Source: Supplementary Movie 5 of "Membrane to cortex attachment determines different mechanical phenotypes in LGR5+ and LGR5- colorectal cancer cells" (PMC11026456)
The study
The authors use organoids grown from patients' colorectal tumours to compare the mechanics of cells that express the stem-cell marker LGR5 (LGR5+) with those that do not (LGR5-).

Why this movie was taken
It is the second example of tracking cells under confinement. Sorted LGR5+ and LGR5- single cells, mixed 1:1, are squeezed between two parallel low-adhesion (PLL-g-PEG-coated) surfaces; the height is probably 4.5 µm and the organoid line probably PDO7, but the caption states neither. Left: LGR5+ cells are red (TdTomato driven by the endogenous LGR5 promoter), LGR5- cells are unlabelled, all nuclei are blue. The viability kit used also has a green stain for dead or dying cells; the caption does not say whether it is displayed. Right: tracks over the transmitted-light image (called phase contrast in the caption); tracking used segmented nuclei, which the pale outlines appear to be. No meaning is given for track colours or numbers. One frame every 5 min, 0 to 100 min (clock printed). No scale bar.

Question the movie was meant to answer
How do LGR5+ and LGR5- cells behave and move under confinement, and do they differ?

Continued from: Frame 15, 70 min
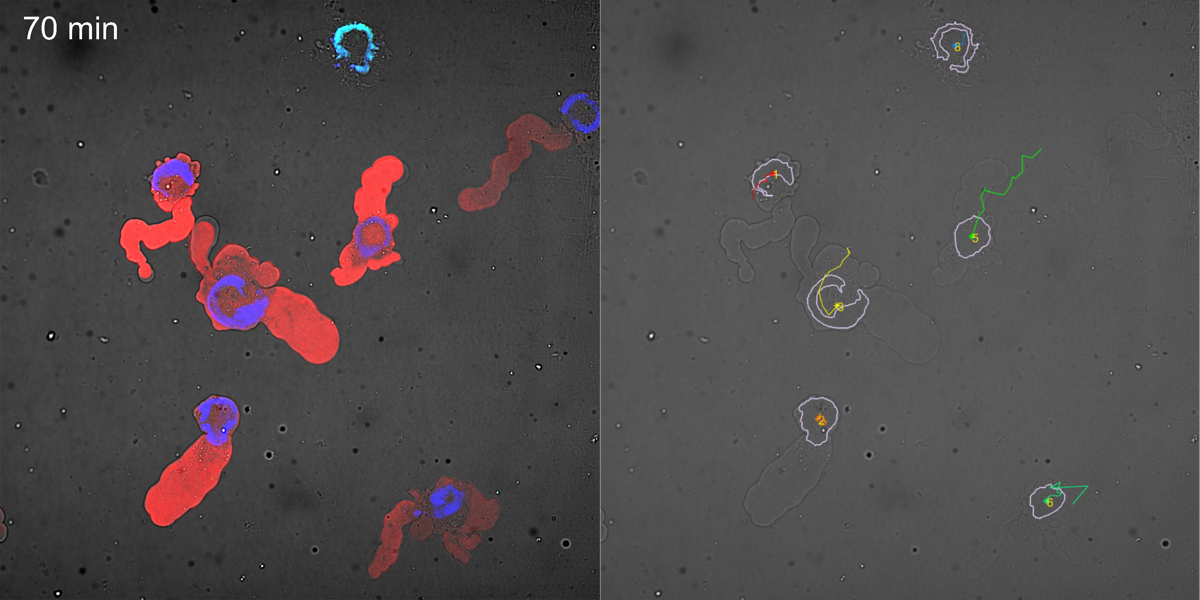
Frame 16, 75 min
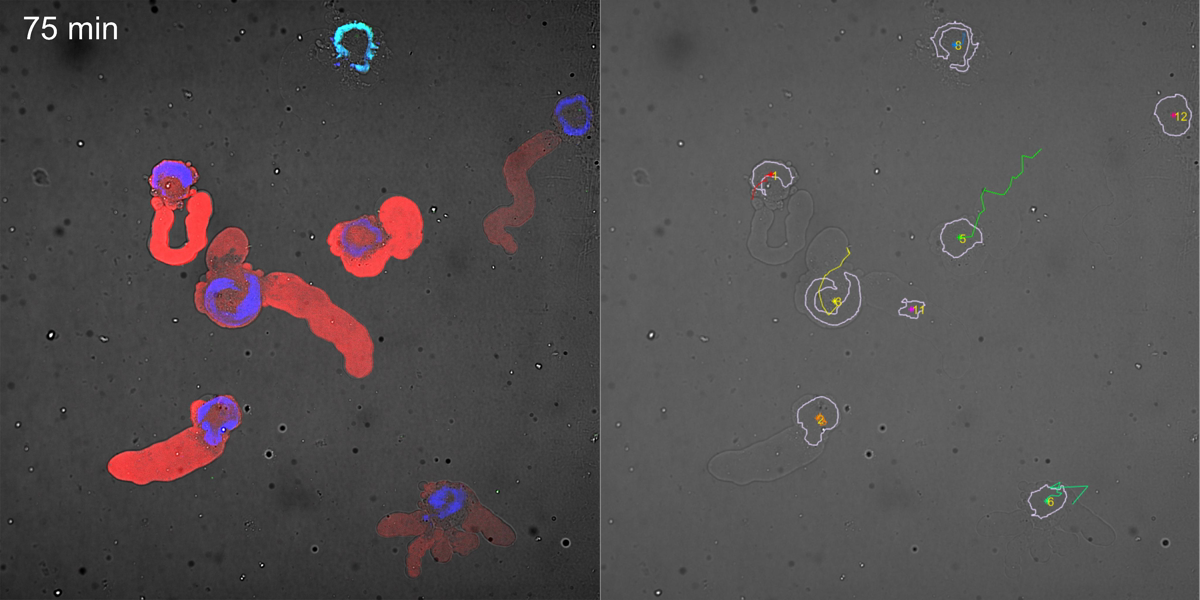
The LGR5+ cells mostly reshape existing fronts in this interval. The central cell narrows and lengthens its broad protrusion into a bent, scalloped arm, consistent with stepwise blebbing, and most of its smaller lobes flatten. A competing oval bleb, which widened from the thin finger or replaced it, persists on the other side. Dark grains inside this bleb suggest organelles were carried in by the flow, while the nucleus barely moves.

The cell farther across loses its straight, two-ended shape, and its cytoplasm fills one round lobe and a broad rim around the body. Its nucleus steps about a third of its width away from the large lobe, again compatible with recoil. The lower cell swings and lengthens its protrusion while its nucleus stays tapered at the neck, and the compact cell's arm forms a hairpin, by curling or by regrowth.

The weakly labelled cell splits its long arm's cytoplasm among several stubby ones. The edge cell's nucleus, now fully visible, shifts slightly toward its long protrusion. Outline 11 encloses no nucleus, and the presumed LGR5- cell remains inert.

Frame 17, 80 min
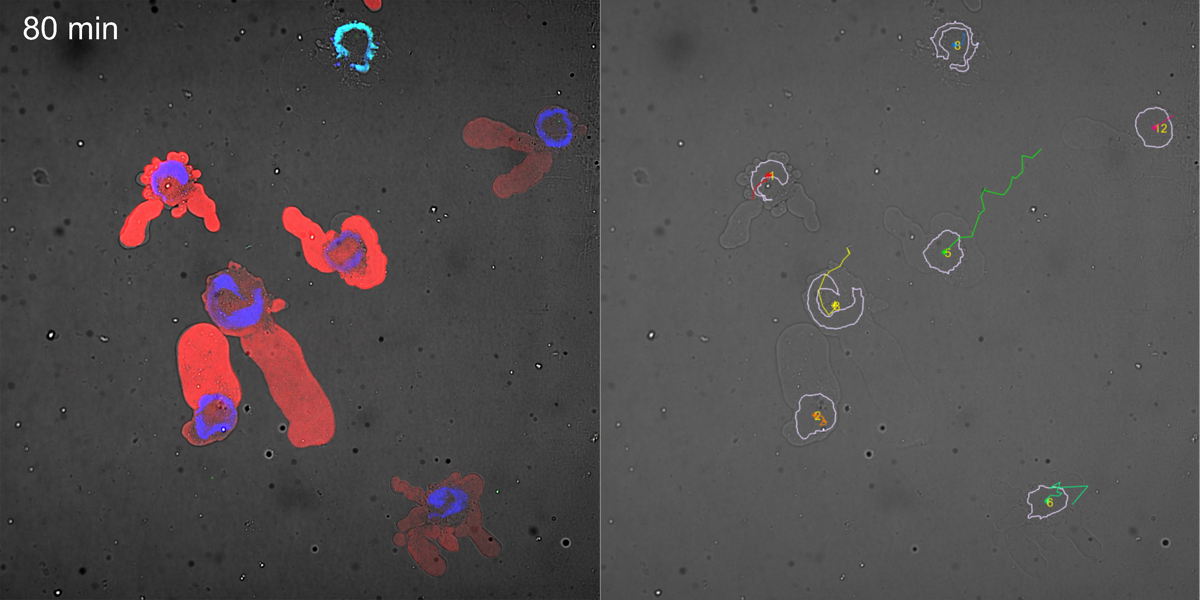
The lower LGR5+ cell swings its front by more than a right angle and again leaves its nucleus behind. A broad lobe now fills toward the central cell, while a small granular remnant marks the old base, and the nucleus loses its taper but scarcely moves. Probably contraction of the old protrusion returned cytoplasm through the body into weaker cortex. The central cell instead consolidates: its opposing oval bleb empties as its arm widens, straightens and swings. The compact cell's hairpin gives way to two splayed arms amid many small blebs.

The LGR5+ cell farther across replaces its round lobe with a thin arm on the other side, keeping a broad rim behind. Its nucleus steps about half its width, extending a fairly consistent drift of over three nuclear widths despite changing fronts. The edge cell's nucleus moves similarly, toward its now two-lobed protrusion. Stationary debris argues against bulk flow, so some cells do gain net displacement. The weakly labelled cell reshuffles its arms, and the nuclear knob that had looked separated at one neck is no longer distinct; probably it has been drawn back into the main nucleus, which would make this squeezing reversible. Outline 11 vanishes, and the presumed LGR5- cell remains inert.

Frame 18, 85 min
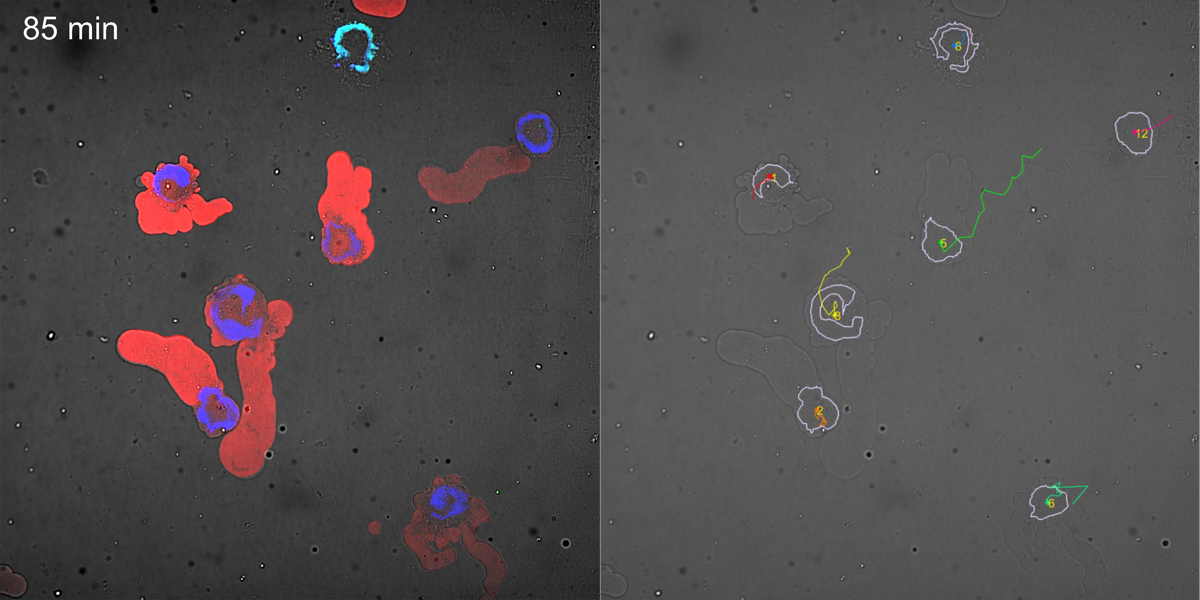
The edge LGR5+ cell now gives the clearest coupling of front to body. Its two lobes have become one long protrusion, and its nucleus steps nearly half its width toward it, broadly continuing the previous direction. Probably a single outlet held in line with the body lets contraction bring the rear forward.

Elsewhere fronts turn faster than bodies follow. The cell farther across gathers its arm and rim into one scalloped protrusion pointing back across its earlier drift. Its nucleus shifts slightly toward it, so recoil does not explain every step. The compact cell replaces one arm with a broad, many-lobed apron.

The central cell's arm swings against the lower cell and ends in a rounded bulge. A faint arc at the bulge's base may be old cortex left behind by a new bleb. The lower cell's protrusion swings aside and lengthens, and its nucleus bulges into the neck again.

The weakly labelled cell extends one arm, and a round TdTomato-positive piece lies apart, either shed or on an unseen tether. The presumed LGR5- cell remains inert.

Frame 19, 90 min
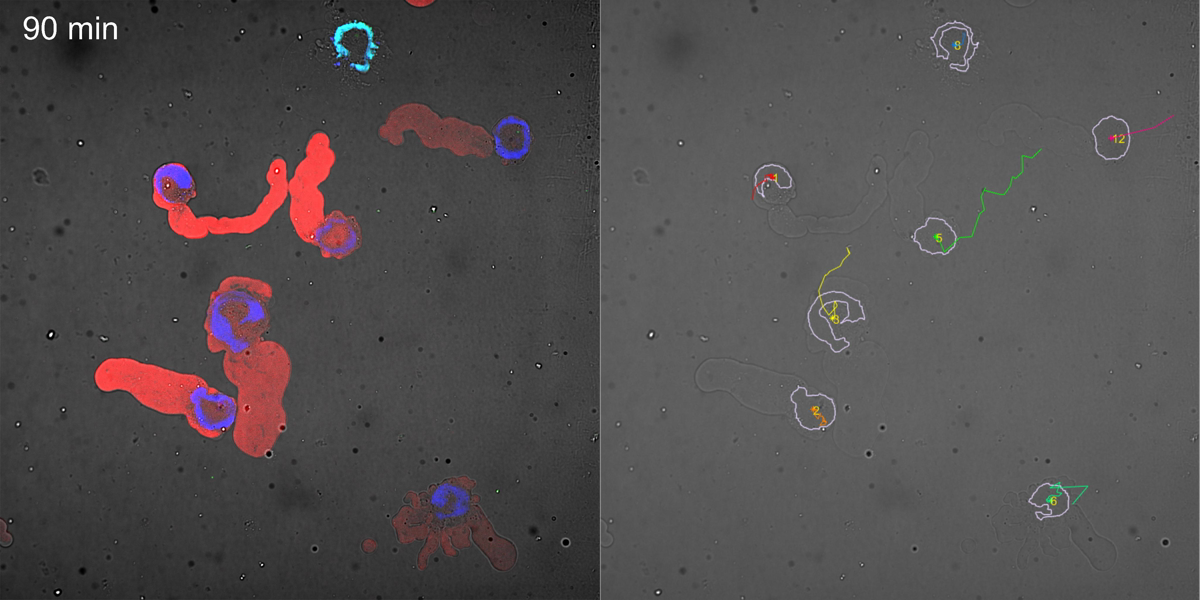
The edge LGR5+ cell strengthens the link between a held front and real travel. Its protrusion reaches farther forward, and its nucleus steps just over half its width the same way, so front and rear advance together. In other cell types, cortex flowing rearward along a stable bleb drives such movement through weak, non-specific friction (PMC4328143, PMC8253594); that flow cannot be seen here. In zebrafish cells, stable blebs on PEG-passivated surfaces kept their cortical flow without moving the cell (PMC4328143), so differences in friction could explain why some polarised cells here stay in place.

The compact cell condenses its broad apron and side arm into one thin, curved arm several body diameters long. Its body becomes smooth and nearly bleb-free, suggesting that contraction emptied the competing blebs into one outlet. The arm's tip abuts the neighbouring LGR5+ cell without an evident response, and its nucleus stays put. That neighbour holds its front's general direction, and its nucleus follows by about a fifth of its width.

The central cell shortens and widens its arm while a new lobe caps the opposite side, probably as pressure finds another outlet. The lower cell mostly straightens its protrusion. The weakly labelled cell reshapes its arms, its small piece still apart, and the presumed LGR5- cell remains inert.

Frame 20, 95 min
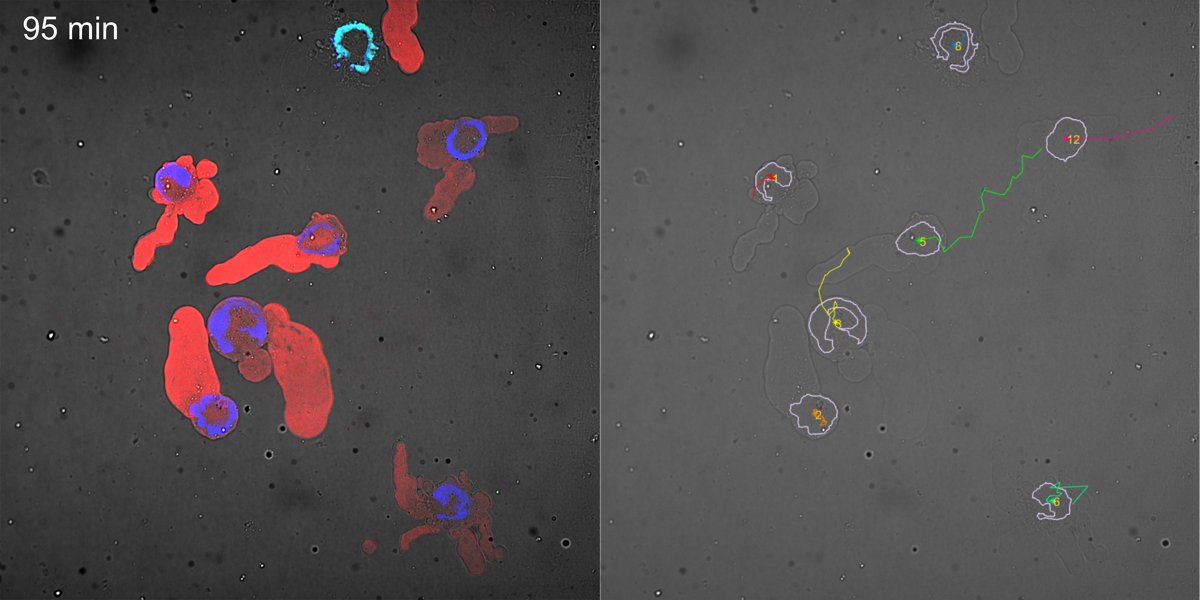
The edge LGR5+ cell makes its largest step yet as its front breaks up. Its nucleus advances more than its own width into the space its protrusion occupied, while that protrusion is replaced by a forward lobe, a sideways arm and a thin rearward one. Probably contraction of the rear brought the body forward, then pressure found several outlets, so travel can outlast a single front, at least briefly.

The LGR5+ cell farther across swings its front sideways, and its nucleus follows by under half its width. The compact cell loses its long arm, and with it contact with that neighbour, refilling as lobes and a new arm while its nucleus stays put. The lower cell's protrusion likewise turns without its nucleus.

The central cell smooths its body and loses its cap lobe. Its main protrusion now joins the flank, with a small round bleb near the old base; dark streaks inside may be organelles carried by flow.

The weakly labelled cell exchanges arms, its piece still apart. Another TdTomato-positive protrusion extends farther into view, its nucleus unseen. The presumed LGR5- cell remains inert.

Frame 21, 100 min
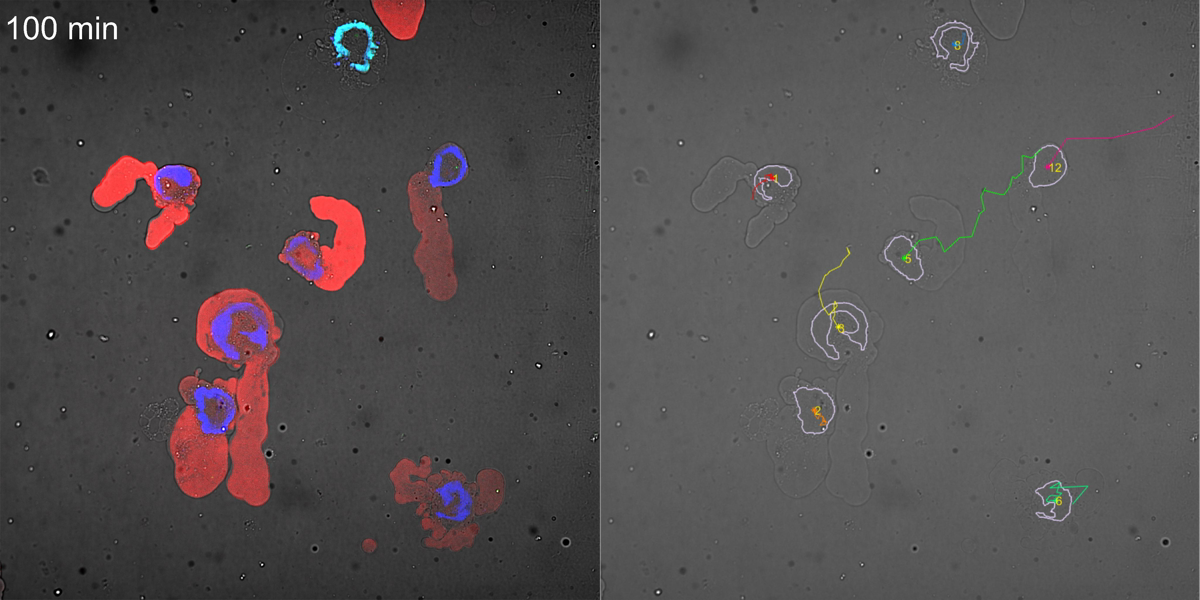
The lower LGR5+ cell reverses its front within five minutes and has probably ruptured briefly. Its protrusion now extends from the opposite side of a nucleus that barely moves, and a TdTomato-free foam of membrane outlines appears beside it. Its summed TdTomato signal falls by about 30%, while its outlined area grows only about 7% and the adjoining central cell's total does not fall. Swelling within this flat gap would therefore not account for the loss, and cytoplasm probably leaked through a torn bleb. The cell still holds TdTomato and blebs, so any breach was probably small or resealed.

The central cell inflates a broad bleb around its body while its older arm narrows. Dark arcs inside may be abandoned cortex.

The edge cell gathers its lobes into one front, and its nucleus turns to follow by about three-quarters of its width, so travel bends with the front. The cell farther across reverses instead, its nucleus stepping toward the old front, by recoil or delayed following. The compact and weakly labelled cells reshape in place.

LGR5+ cells thus range from near-stationary blebbing to real travel. The one presumed LGR5- cell polarised and shifted too before it died, so it cannot settle the comparison.

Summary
Squeezed between surfaces they can barely grip, these tumour cells probably raise cortical pressure and push cytoplasm out as blebs wherever the cortex yields. LGR5+ cells already carry small lobes and large protrusions at 0 min, and they switch repeatedly between these states. Fronts often turn or reverse within five minutes: the lower cell reverses by 40 min, and the central cell dismantles an arm about three body diameters long between 65 and 70 min. Probably, cortex rebuilt in an old bleb contracts and drives cytoplasm toward a weaker outlet.

Bodies follow unevenly. The lower and compact cells' nuclei stay nearly in place, the central cell drifts about one body diameter by 100 min, and the LGR5+ cell farther across travels roughly four nuclear widths. The edge cell covers about three between 75 and 100 min, its nucleus following a held, then turning, front. The presumed LGR5- cell blebs from 0 min, holds single large protrusions from 10 to 25 min and shifts by about one nuclear width. At 30 min it balloons and turns granular, and from 35 min its nucleus takes up what is probably the dead-cell stain.

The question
The movie answers it partly. It shows that LGR5+ cells bleb vigorously under confinement and that some migrate, with marked variation among them: compare 0, 40, 65 and 80 min, and the tracks at 100 min. It also shows that strong, polarised blebbing is not restricted to LGR5+ cells: the only TdTomato-free cell made large, redirected protrusions (0 to 25 min) and moved about as far as the most mobile LGR5+ cell tracked then. It does not show whether the populations differ, because that cell died early, its track restarted after the field's edge cut it, and one cell cannot represent a population. The authors' companion tracking movie, by its caption, includes a fast LGR5- cell. The weakly labelled cell blebs throughout with little travel, but its faint TdTomato is visible from the start and later approaches the edge cell's, so it is more likely LGR5-low than cleanly LGR5-. Its changing nuclear outline also inflates its track. Many viable cells of each type are needed.

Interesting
First, front size does not predict travel. The central cell's giant arm at 65 min moves its nucleus little, while the dimmer edge cell advances strongly. Front persistence, rearward cortical flow or friction may matter more than LGR5 reporter level; in zebrafish, stable-bleb cells on PEG-passivated surfaces kept cortical flow without moving (PMC4328143). I am confident of the mismatch, not its cause; imaging cortical actin and myosin while varying surface friction would test it.

Second, many nuclei curve around a granular, TdTomato-poor centre (40 to 100 min), while protrusions are mostly smooth. Confinement may press nuclei against a crowded organelle mass that stays behind when cytosol flows. Nuclear material can also be pulled into necks and released, as in the lower cell (10 to 35 min) and, with a seemingly separate knob, the weakly labelled cell (65 to 80 min). The shapes are clear, the explanation moderately likely; organelle and lamin labels with 3D imaging could test it.

Third, the lower cell's summed TdTomato signal drops by about 30% by 100 min beside a new, unlabelled membrane foam, while its area grows only about 7%. It may have torn a bleb and resealed. I have moderate confidence in a leak, since swelling alone would need a taller cell, but it rests on one frame; faster imaging with a membrane-impermeant dye and a repair-protein reporter would help.

